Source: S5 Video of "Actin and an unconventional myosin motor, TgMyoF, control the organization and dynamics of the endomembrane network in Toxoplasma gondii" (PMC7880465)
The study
The authors fluorescently label organelles of the secretory pathway in this intracellular parasite, film them live, and test what actin and an unconventional myosin motor, TgMyoF, do in their organization and dynamics.

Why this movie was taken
It compares the endoplasmic reticulum (ER) with and without TgMyoF. The parasites are TgMyoF-AID tachyzoites, in which TgMyoF carries a tag that causes its degradation when auxin (IAA) is added; they grow inside human foreskin fibroblasts. They express eGFP-HDEL, which labels the ER (shown in grey). The paper describes the parasite ER as nuclear envelope, peripheral tubules and peripheral cisternae. Left: ethanol (control), right: IAA (TgMyoF depleted), 18 h before imaging according to the caption (15 h in the related figure legend). Live widefield fluorescence at 37 °C, 4 frames per second (0.25 s apart), 241 frames, about 60 s. No clock is printed. Scale bar 5 µm.

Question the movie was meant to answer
How does the ER network behave over about a minute in parasites with and without TgMyoF, and do the two differ in any way?

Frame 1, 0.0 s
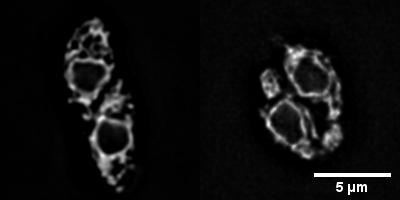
Two control *Toxoplasma* tachyzoites and a small TgMyoF-depleted group each spread ER around and beyond their nuclei, presumably one continuous lumen per cell although a single optical plane cannot show every link. The HDEL signal retrieves eGFP to the ER, so the reporter fills the lumen and leaves the nucleoplasm dark inside each nuclear envelope ring. This compartment folds and exports the proteins that supply the Golgi, and then the micronemes, rhoptries and dense granules. ER networks stay dynamic as tubules extend, retract, slide and fuse. Animal cells drive much of this along microtubules, whereas in plants myosin XI motors drive ER remodelling (PMC4033215). *Toxoplasma* microtubules lie mostly under the pellicle, so TgMyoF is a plausible ER motor, either pulling directly on actin or by keeping the cytosolic actin network moving, which it is known to do (PMC13120683). Its depletion tests that.

At this moment the control ER is an open mesh beyond one nucleus, with tubules, small loops and denser cisterna-like patches at the ends of both cells. Without TgMyoF, the nuclear envelopes are intact and peripheral ER persists, so hours of depletion do not abolish the ER. Here it forms strands beside the nuclei and compact patches, some perhaps belonging to parasites cut by the focal plane. The different cell orientations could explain this contrast, and a single frame cannot show movement.

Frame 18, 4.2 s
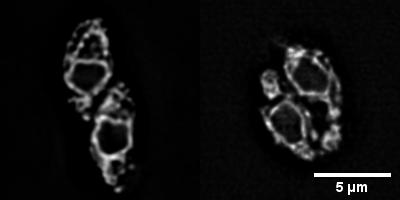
The control ER remodels its tubules within seconds, while the nuclear envelopes it joins stay almost in place, so this is not whole-cell drift. Between the two nuclei, a single projection bends into a hook by 0.8 s, curls into a small ring by about 2 s, then opens into a branched array. Beyond the upper nucleus, cross-linking tubules disappear and one arm of the arch that remains breaks at about 1.5 s. Its stump and the far strand then meet again by 3.8 s, so by 4.2 s a continuous arch surrounds a larger open space. A small loop inside it outlasts the cross-links before fading. Such changes suggest tubules being pulled, retracting and re-fusing, plausibly with TgMyoF moving ER or attached cargo along actin, although tubules leaving the focal plane could mimic both loss and rejoining.

Without TgMyoF, the ER largely keeps its layout: patches and most strands remain recognisable with only local changes. It is not frozen, because the strand beside the lower nucleus is interrupted by 4.2 s, perhaps by breakage or by moving out of focus. The early contrast fits a motor role, but these few parasites over four seconds cannot establish it.

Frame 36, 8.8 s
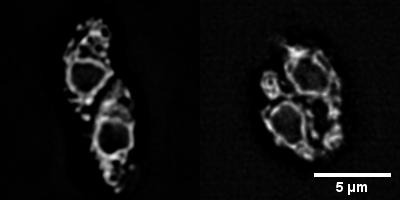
The control ER keeps rebuilding: after opening up, the network beyond the upper nucleus closes in again. The small loop inside the arch is clear again by 5 to 6 s, and by 8.8 s cross-links divide the space into several small meshes, so tubule loss and gain probably balance. Behind that nucleus, a looped patch flattens against the envelope, then shrinks to a compact knot with fine side tubules. In the lower parasite, the branched array merges into a broader, sheet-like patch, perhaps tubules converting to cisterna or a cisterna entering focus. The upper nuclear envelope also deforms: one corner is drawn to a point, and the end facing the compacting knot tapers steadily toward it, extending by roughly 0.1 to 0.2 µm, as if attached ER or cytoskeletal forces pull on it.

Without TgMyoF, the main patches and envelopes hold position. A fine curved strand now appears between the isolated patch and the nuclei, so local movement persists. The strand beside the lower nucleus looks more continuous around 7.5 s, after its interruption at 4.2 s, arguing against permanent breakage.

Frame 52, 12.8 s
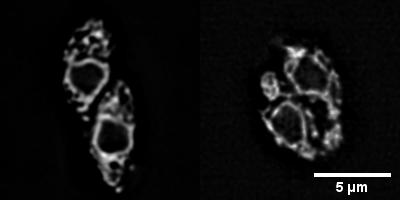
The control nuclear envelope keeps its angular shape for most of this interval and only starts to recover at its end: the upper nucleus's pointed corner and the taper behind it both persist to about 11.5 s and begin to shorten after 12 s, so the nucleus is still angular at 12.8 s. This fits a pull from attached ER or the cytoskeleton that lasts several seconds and then eases, although no tether is resolved. Beyond that nucleus, a small ER ring persists until 10.8 s, opens into a hook by 11.5 s, then breaks into short strands, so the meshes that had just closed last only seconds. Behind it, the compact knot sends a curved tubule toward a separate ER spot, nearly reaching it at 12 s before the tubule shortens. In the lower parasite, a thin arch completes a loop at 12 s, then becomes patchy, while the sheet-like region turns more mottled, perhaps a cisterna reverting to tubules or shifting focus.

Without TgMyoF, the patches and envelopes keep their places; only fine strands shift, including the one between the isolated patch and the nuclei, which straightens. The motor's loss therefore seems to reduce large rearrangements more than small local movement.

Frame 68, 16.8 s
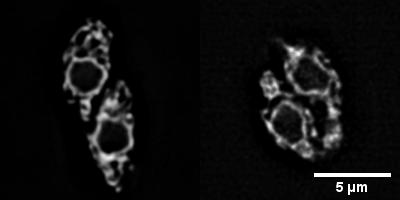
The control ER is rebuilding connections it had just lost. Behind the upper nucleus, the compact knot sends its tubule toward the separate ER spot again; by 14.8 s the gap has closed, consistent with tubule fusion, although overlap could look the same. The joined tubule becomes S-shaped, then by 16.8 s folds into a short ladder of tiny loops. As it lengthens, the nearby end of the nuclear envelope loses its taper, drawing back by about 0.1 µm, and the whole nucleus becomes the roundest it has been, perhaps because tension there eases. Beyond it, short strands curl into an arch by 14 s and close into a ring by 14.8 s, forming meshes against the envelope that partly fragment again by 16.8 s.

Without TgMyoF, the patches and envelopes still hold position. The strand beside the lower nucleus becomes more nearly continuous around 14 to 16 s, then is shorter and beaded again, so local reshaping continues without comparable network reorganisation.

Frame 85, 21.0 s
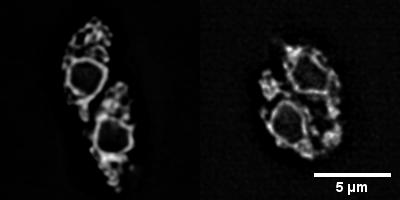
The control ER again changes shape together with the nuclear envelope it joins. Behind the upper nucleus, the ladder of tiny loops merges into one elongated loop by 18.2 s, then collapses into a compact strand by 19 s. As it compacts, the rounded envelope narrows toward it and by 21 s tapers into a stalk. This reverses the rounding seen as that ER lengthened, supporting mechanical coupling between the two, though who pulls whom is unresolved and actin is not labelled. Beyond the nucleus, a ring against the envelope is clear from 18.2 to 19 s, then opens into an arch. In the lower parasite, the broad arch at the end facing its neighbour contracts into a small ring by 21 s, and the open loop at its other end is replaced by finer meshes.

Without TgMyoF, the envelopes and patches stay in place, but the isolated patch becomes more irregular and its strand toward the nuclei shortens or leaves focus. Depleted ER therefore still reshapes locally, probably through residual forces or thermal motion.

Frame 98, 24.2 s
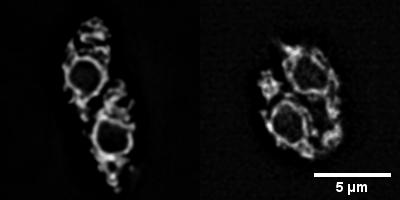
The control ER seems to lose a connection at the envelope's tapered end. Behind the upper nucleus, the stalk thins by 22 s, leaving a bright tip that separates from its base at 22.5 s, with only faint signal between them afterwards. The envelope does not relax in response: its end stays drawn toward the stalk's base through 24.2 s, even though the rest of the nucleus becomes slightly rounder. Either the base, which remains attached, carries the pull, or a tubule too thin or out of focus still spans the gap, so this episode does not support simple release of tension.

Beyond this nucleus, the strand along the cell's side breaks at 22 s and leaves a stub, while a fine, beaded cross-link forms from the arch toward that side. In the lower parasite, the small ring facing its neighbour opens into a hooked branch, while fine meshes at its other end merge into one clear loop.

Without TgMyoF, the envelopes and patches hold position. The isolated patch becomes more compact and the strand beside the lower nucleus more continuous, again only local reshaping.

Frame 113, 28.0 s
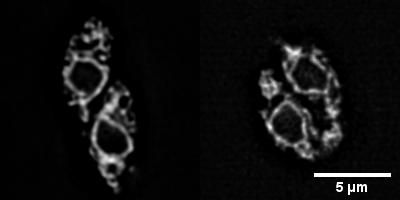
The control ER regains the connection it seemed to lose behind the upper nucleus: the detached tip is joined to its base again by 25.5 to 26 s, then persists as a stalk with a short side branch. Such rapid recovery could be re-fusion, but it also makes an unresolved or out-of-focus tubule more likely than true severing at 22.5 s. The envelope stays tapered toward this junction until about 27 s, then broadens a little by 28 s while the stalk remains, so an attached stalk alone does not set the nucleus's shape.

The lower nucleus changes shape more. Its end toward the dense ER facing its neighbour extends from about 23.5 s and is clearly tapered by 25 s; the opposite shoulder then flattens from about 26 s, leaving the nucleus distinctly lopsided at 28 s, as if the balance of pulling forces had shifted. Nuclear rotation could contribute. Beside that ER, the hooked branch and a separate strand close around an open space, while beyond the upper nucleus the thick crossbar gives way to beaded tubules and new meshes.

Without TgMyoF, patches hold position and both nuclear outlines stay nearly constant. A very faint thread begins to show between the isolated patch and the ER on the lower nucleus's flank, so fine ER still moves where the nuclei do not.

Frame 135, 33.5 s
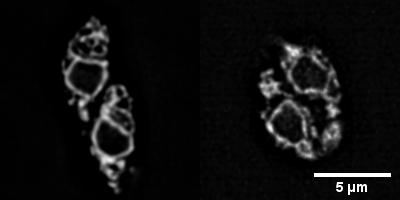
The control ER shifts from open branches to closed loops in both cells, a sign that tubule contact and probably fusion are outpacing loss for the moment. Beyond the upper nucleus, a hook beside the envelope curls into a small ring by 29.8 s. An arch then spans the region, and by 33.5 s cross-links subdivide it into several meshes. A small loop also opens against this nucleus's flank at about 32.2 s. In the lower parasite, an arch from the dense strand encloses an open space by about 30.7 s. A cross-link then cuts off a small ring at its tip, while the hazy, sheet-like area against the envelope resolves into a curved tubule by 33.5 s, perhaps a cisterna converting or a tubule entering focus.

Behind the upper nucleus, the stalk thickens and its junction with the envelope becomes faint, while the envelope's opposite side flattens and one corner sharpens. Pulling points therefore probably shift around the nucleus.

Without TgMyoF, the layout persists, but a thin thread now bridges the isolated patch and the ER on the lower nucleus's flank, clearest at 29 to 31 s and fading by 33.5 s. It suggests a fine tubule linking the two, or one passing through focus, so slender ER can still form contacts. One peripheral patch rounds into a smoother oval and the isolated patch's strand toward the nuclei is clearer again.

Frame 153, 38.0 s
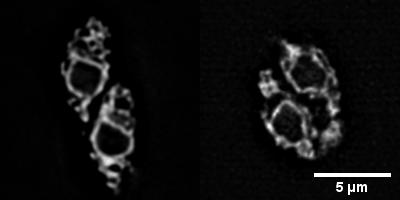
The control ER undoes several of the loops it had just closed, but not all of them, so its connections differ in lifetime. In the lower parasite, the cross-link that cut off the tip ring is gone by 35 s, leaving one larger loop with a beaded rim by 38 s. The curved tubule against that envelope blurs back into a hazy, sheet-like area, which could be a tubule-to-cisterna change or movement through the focal plane. Beyond the upper nucleus, a strand parallel to the envelope is distinct at 36.5 s, then breaks up as the larger meshes become small, beaded ones. The loop on this nucleus's flank, by contrast, stays open throughout, perhaps because a short tubule held close to the envelope is exposed to less pulling.

Behind that nucleus, the stalk's junction is clear again by 34.2 s, so its fading was not lasting detachment. The stalk broadens around 35.8 s, then slims and branches. Meanwhile the envelope's opposite edge tilts, consistent with uneven, shifting pulls.

Without TgMyoF, the layout holds; the smooth oval patch becomes ragged, but its position and neighbours do not change appreciably.

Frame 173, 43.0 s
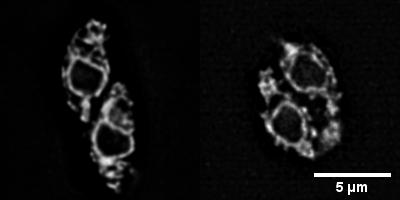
The control ER alternates between opening and closing, and the upper nucleus is deformed again as it does so. Beyond that nucleus, the small meshes thin out from 39.8 s, and a strand along the cell's side links the distal cluster to the envelope at 41.2 s. It then becomes patchy, leaving a wide open space by 43 s, and the loop on the nucleus's flank, open for about nine seconds, breaks up after 41 s. In the lower parasite, the larger loop opens into a hook by 40.5 s, then a small ring forms at its tip by 43 s. The hazy area against that envelope first gains a curved rim, then spreads into the open space, consistent with cisternal expansion or sheet-like ER entering focus. At this cell's other end, the ladder-like meshes compact and partly separate.

Behind the upper nucleus, the branched stalk becomes a straight rod, while the envelope beside its junction flattens and looks interrupted. The far corner of the same nucleus is drawn out, so the pull may have moved there; the interruption could be envelope leaving focus.

Without TgMyoF, the ER moves mainly as blocks: since the start, the upper nucleus and its patch have slid together about 0.3 µm away from the lower nucleus, with other peripheral patches shifting less, keeping the layout. The strand beside the lower nucleus again breaks into beads after 41.2 s, and the isolated patch lengthens slightly.

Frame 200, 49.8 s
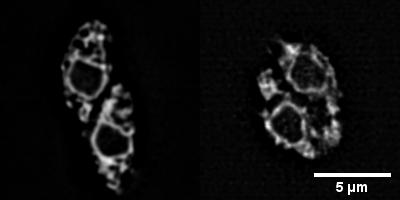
The control ER converts its most sheet-like region into tubules. In the lower parasite, the hazy area against the envelope becomes mottled by 45.2 s, then resolves into a small ring at 47.5 s and cross-linked strands at 48.5 s. By 49.8 s these have collapsed into a thick clump across an open space from the dense strand. This passage through ordered tubules favours real cisterna remodelling, although a focus shift could contribute.

Behind the upper nucleus, the rod opens into a small loop by 44.5 s, blurs into a wedge around 45.2 s, then shows the loop again for most of the time to 49.8 s, as if its tubules separate or a sheet acquires a hole. The envelope there is continuous again by 44 s, so the earlier interruption was probably not a lasting break. The loop on this nucleus's flank also re-forms by about 45 s. Beyond this nucleus, a branched strand and small side meshes occupy the space that had opened.

Without TgMyoF, the patches keep their arrangement; the isolated one stays elongated and looks more hollow, while a bead at the end of the strand beside the lower nucleus stays bright from 43 s and dims only after about 49 s, as if lumen had collected there.

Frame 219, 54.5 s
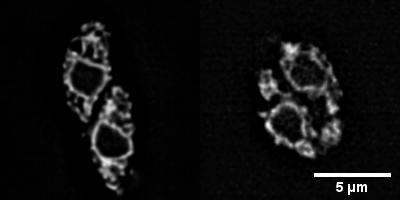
The control ER links its tubules into larger circuits, again in step with the nuclear envelope. Behind the upper nucleus, the single loop becomes two stacked loops by 51.2 s, then a narrow stalk. The envelope tapers into it from about 51 s and stays angular, another instance of ER compaction coinciding with apparent pulling. A beaded strand along the cell's side lengthens and by 54.5 s meets the stalk's tip, closing a wider loop, probably by fusion, though overlap could look the same. Beyond that nucleus, a short branch extends toward the envelope and touches it by about 51.8 s, and a second, roughly parallel tubule grows beside it but ends in a free bead short of the envelope. In the lower parasite, the thick clump and dense strand break into beaded tubules that fill the open space between them, so the clump was not a stable state.

Without TgMyoF, patches keep their arrangement. The strand beside the lower nucleus is clearest around 52 s, that nucleus's end facing its neighbour becomes slightly blunter, and a fine wisp at the upper patch fades by 54.5 s, perhaps leaving focus.

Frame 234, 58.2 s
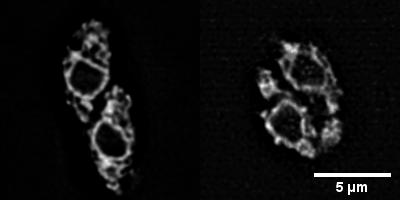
The control ER breaks open the circuit it had just closed. Behind the upper nucleus, the strand from the cell's side and the stalk form a smooth, continuous V by 56.5 s, which strengthens the case that they had really joined. By 58.2 s the stalk has shortened to a wedge near the envelope, leaving the strand's tip apparently free. The envelope's end, which had begun to blunt slightly while the V was intact, rounds further as this link is lost. That is consistent with released tension, although the early blunting means the link was not the only influence, and a thin or out-of-focus tubule could remain.

Beyond that nucleus, the branch that had touched the envelope loses contact by about 56.2 s, and a small ring forms along the side by 56.5 s and persists. In the lower parasite, a ring opens within the meshes at the end away from its neighbour.

Without TgMyoF, the patches keep their arrangement, while the strand beside the lower nucleus encloses a small loop. Over nearly a minute, depletion has coincided with a retained layout and local reshaping, supporting a TgMyoF role in larger rearrangements, though only in these few cells.

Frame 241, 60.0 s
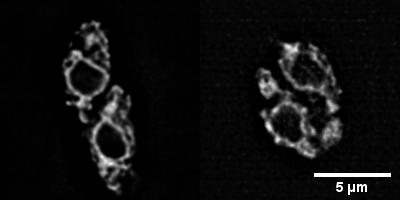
The control ER makes a new junction in under a second. Behind the upper nucleus, the strand whose tip had seemed free meets the side of the wedge by 59.0 s, forming a short crossbar with a hook hanging below it that persists to 60 s. This fits tubule sliding and fusion into a branch point, though overlap could look the same. Against that nucleus's flank, a small ring is open by about 59 s. In the lower parasite, the ring at the far end gives way to crossing strands, a tubule loop lies alongside the envelope by 59.5 s, and the nucleus, already tapered toward the dense ER, lengthens along that axis while its side next to the loop flattens, again consistent with pulling.

Without TgMyoF, the patches keep their shapes and neighbours, but the upper nucleus with its patch has crept about 0.4 µm away from the lower one over the minute, a slow slide of whole regions. The loop beside the lower nucleus becomes beaded. ER layouts 10 s apart, once aligned, match much better here (correlation 0.92) than in controls (0.78). The motor therefore seems dispensable for small movements, but probably powers the rapid rebuilding seen in controls, directly or by keeping cytosolic actin dynamic (PMC13120683). More cells, in matched orientation, would be needed to establish this.

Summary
The parasite ER is a membrane network joined to the nuclear envelope, with its lumen filled by eGFP-HDEL. In controls its tubules appear to extend, retract and join within seconds, while the nuclei shift only 0.2 to 0.3 µm in a minute. Beyond the upper nucleus, a mesh opens into an arch by 4.2 s, subdivides by 8.8 s, and keeps cycling between rings, arches and branches until 60 s. Behind that nucleus, ER forms a ladder of loops (16.8 s), a stalk (28 s), an open loop (49.8 s) and a branched junction (60 s). In the lower parasite, sheet-like ER resolves into rings and strands at 47.5 to 48.5 s, then clumps by 49.8 s. Gain and loss of connections probably balance, so the network persists although most links are short-lived; a loop on the upper nucleus's flank lasts longer, about nine seconds from 32.2 s. Control nuclear envelopes change shape too. After TgMyoF depletion, the main patches stay recognisable from 0 to 60 s, while fine strands bead, shorten or reappear. The upper nucleus and its patch creep together about 0.4 µm away from the lower one.

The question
The movie answers partly. Control ER reorganises continuously: the frames at 0, 16.8, 28, 49.8 and 60 s show different tubule arrangements around the same nuclei. TgMyoF-depleted ER keeps its general layout in those same frames, but is not frozen. After alignment, images 10 s apart correlate at 0.78 in controls and 0.92 after depletion. The two control cells differ (0.70 and 0.82), so part of the gap reflects which ER is in view. In the same study's companion movie (S4), the same measure gives 0.85 with solvent, 0.96 with the actin drug cytochalasin D and 0.78 with the microtubule drug oryzalin, which points to actin. The difference fits TgMyoF powering large rearrangements, directly or through actin, since its depletion is known to slow and bundle cytosolic actin (PMC13120683). It rests on very few parasites, one vacuole per condition, in different orientations and focal planes. No rescue or auxin-treated parental line is shown, and actin is unlabelled, so the movie cannot establish mechanism.

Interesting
First, the control nuclear envelope often tapers toward compacted ER (8.8, 21 s) and rounds when that link lengthens or seems lost (16.8, 58.2 s), but it stays tapered when a link thins at 22.5 s. ER may transmit force to the nucleus. I am moderately confident in the association, less in causation. Laser cutting of tubules, or acute actin disruption, would test it, with volumetric imaging to exclude nuclear rotation.

Second, control ER seems to switch between sheet-like and tubular forms within seconds (43 to 49.8 s), which could adjust its surface-to-volume ratio. My confidence is low to moderate because focus shifts can mimic this. Fast volumetric super-resolution with luminal and membrane markers could test it.

Third, depleted ER still reshapes locally, including a thin thread that bridges the isolated patch and the lower nucleus's ER at about 29 to 31 s, while nuclear outlines change about half as much as in controls (roughly 0.03 against 0.07 µm over 10 s). Residual TgMyoF, other motors or thermal motion could explain this. I am confident in the movement, unsure of its source. Tracking after confirmed depletion, with and without actin disruption or ATP depletion, would separate these.

